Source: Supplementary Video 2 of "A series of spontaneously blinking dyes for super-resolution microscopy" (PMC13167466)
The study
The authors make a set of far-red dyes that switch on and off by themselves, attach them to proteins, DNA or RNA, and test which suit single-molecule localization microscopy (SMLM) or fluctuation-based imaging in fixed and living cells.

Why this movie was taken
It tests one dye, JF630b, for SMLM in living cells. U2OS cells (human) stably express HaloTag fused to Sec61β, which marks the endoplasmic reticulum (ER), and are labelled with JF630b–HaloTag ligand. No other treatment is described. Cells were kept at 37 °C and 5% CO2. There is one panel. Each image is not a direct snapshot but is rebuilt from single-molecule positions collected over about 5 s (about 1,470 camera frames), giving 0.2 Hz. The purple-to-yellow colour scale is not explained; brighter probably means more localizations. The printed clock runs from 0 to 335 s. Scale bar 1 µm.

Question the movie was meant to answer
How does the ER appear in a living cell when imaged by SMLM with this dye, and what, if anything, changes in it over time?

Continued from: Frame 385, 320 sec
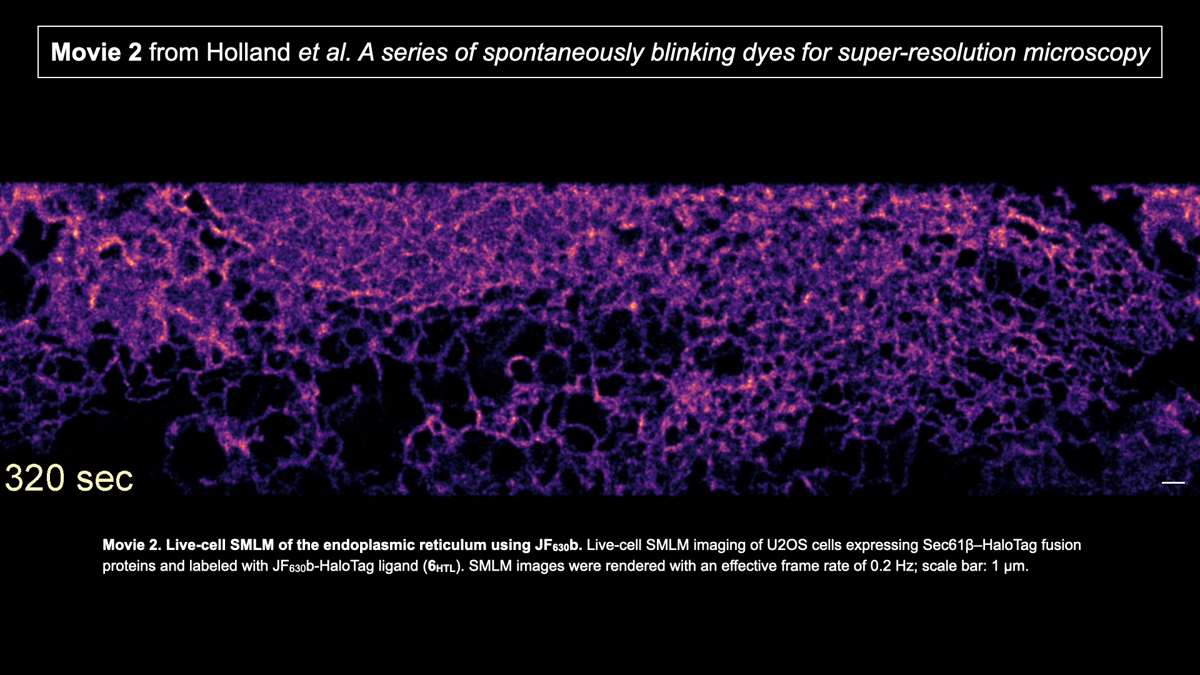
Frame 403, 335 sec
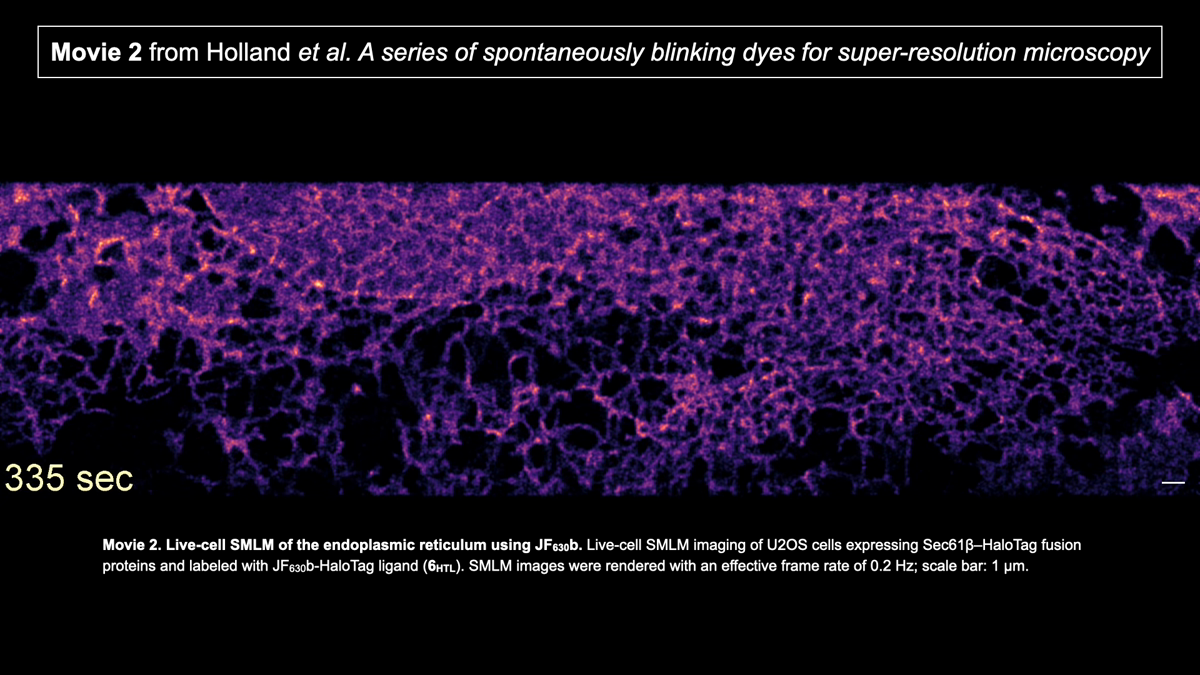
The ER extends a tubule into a large central opening and withdraws it. The tubule hanging there, about 1 µm long at 320 s with a faint extension, reaches about 2.5 µm by 325 s without clearly meeting the far side, then is short again at 330 s and only partly regrown at 335 s. Growth followed by withdrawal, also described for ER tubules in COS-7 cells (PMC11494354), would explain this, though motion out of focus could hide the tip. The oblique strand bounding the opening at 330–335 s is not a new bridge: a wall already reached the far side there at 325 s, upright, and has since tilted and blurred. Nearby, a projecting tip gives way to a compact, densely localized spot at 330–335 s. A faint strand still trails from it, so it may be a tip with a thin link rather than a detached remnant.

The central ring stretches into a taller arch in the last image, with a less clear lower wall, so the closure I favoured at 290–300 s may not have lasted. The putative nuclear envelope keeps its lower border, patchily dense as before.

Over 335 s, the ER has exchanged many tubules and loops yet kept its dense-to-reticular layout, with no clear overall retraction or fragmentation.

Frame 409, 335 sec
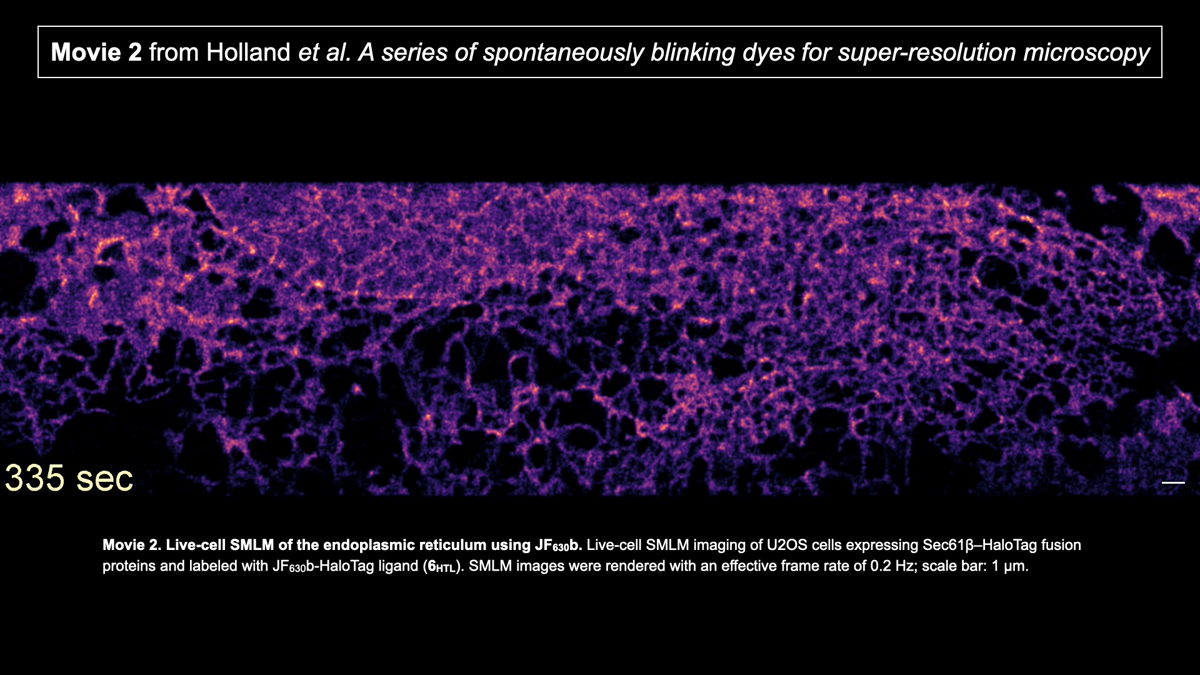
The ER shows no new remodelling here: the clock stays at 335 s and every tubule, junction and gap is unchanged, so this is the last 5 s reconstruction held on screen rather than a network that has come to rest. The ER had been redrawing tubules from one image to the next, so real arrest would be unexpected.

The latest events therefore stay open. The tubule hanging into the large central opening could still extend again and fuse or withdraw for good, and the compact spot nearby could be a tip with a thin link or a remnant. The final image does show that the dye still gives enough localizations at the end to resolve peripheral polygons, the tall central arch and the border of the putative nuclear envelope. Because Sec61β reports only membrane position, the forces and fusion proteins behind the remodelling remain inferred.

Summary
The ER is a connected membrane system in which tubules, three-way junctions and denser membrane coexist. Here it keeps that layout from 0 to 335 s while redrawing its details: in the central network, image similarity (correlation) falls from about 0.84 between successive 5 s images to 0.55 after 50 s and 0.37 after 200 s. A wall between polygons is lost by 5 s, a tubule extends across a central opening at 115–125 s, a strand bridges a far-left opening at 155–160 s and survives to at least 195 s, and a thin strand partitions a polygon into a smaller ring at 180–195 s. Growth with fusion, probably by atlastin, or sliding of existing tubules would explain these links. Other tubules fail to connect: one hangs into a central opening, lengthens to about 2.5 µm at 325 s and is short again at 330 s. Gaps also reverse: the upper far-left gap shrinks by 85 s and rounds up by 95 s. A dense area with a curved border, probably nuclear envelope with ER over it, stays in place. The ER therefore keeps its regional organization while exchanging individual connections, without overall collapse or fragmentation.

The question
The movie answers this partly. It clearly shows that JF630b resolves a living ER as polygonal tubules beside dense membrane, at 0 s and still at 335 s. It also clearly shows local remodelling: compare the central polygons at 0, 85, 175, 260 and 335 s. Mechanism is less clear, because each image sums about 5 s, whereas tubules in COS-7 cells grow at about 1 µm/s (PMC11494354), so growth, missed links and fusion often fall within one image. Sustained structure at 335 s suggests usable labelling throughout, but the nearly constant displayed brightness (within a few per cent) cannot exclude bleaching without localization counts or a known display scale. No conventional imaging, other dye or unilluminated control shows resolution gain or phototoxicity.

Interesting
1. *Rounded gaps that close, reopen and trade places.* At far left, a gap shrinks and reopens at 75–95 s; at 255–280 s one edge opening collapses as its neighbour expands to a round hole. Moving organelles may displace ER; confidence is moderate. Co-imaging mitochondria, lysosomes and lipid droplets would test this.

2. *Uneven stability.* The hooked tubule beside the large empty area, about 2 µm long, remains recognizable from 0 to 335 s while nearby walls come and go, bending only slightly and often ending just short of a junction. Its persistence is clear; what anchors it is not. Contact sites or stable microtubules could; confidence is low. Junction lifetimes could be tracked with microtubule and contact-site markers, then after nocodazole.

3. *A separate membrane beneath the dense ER.* The lasting curved border, and a slit along it that narrows to 70 s, reopens and widens from 270 s, suggest nuclear envelope; confidence is moderate. A round patch about 1.4 µm wide within it stays sparser than its surroundings at one place throughout. It is real at this resolution, but whether it is an envelope fold, an indentation or a hole in overlying ER is open. Lamin or nuclear-pore labelling with three-dimensional SMLM would test both.

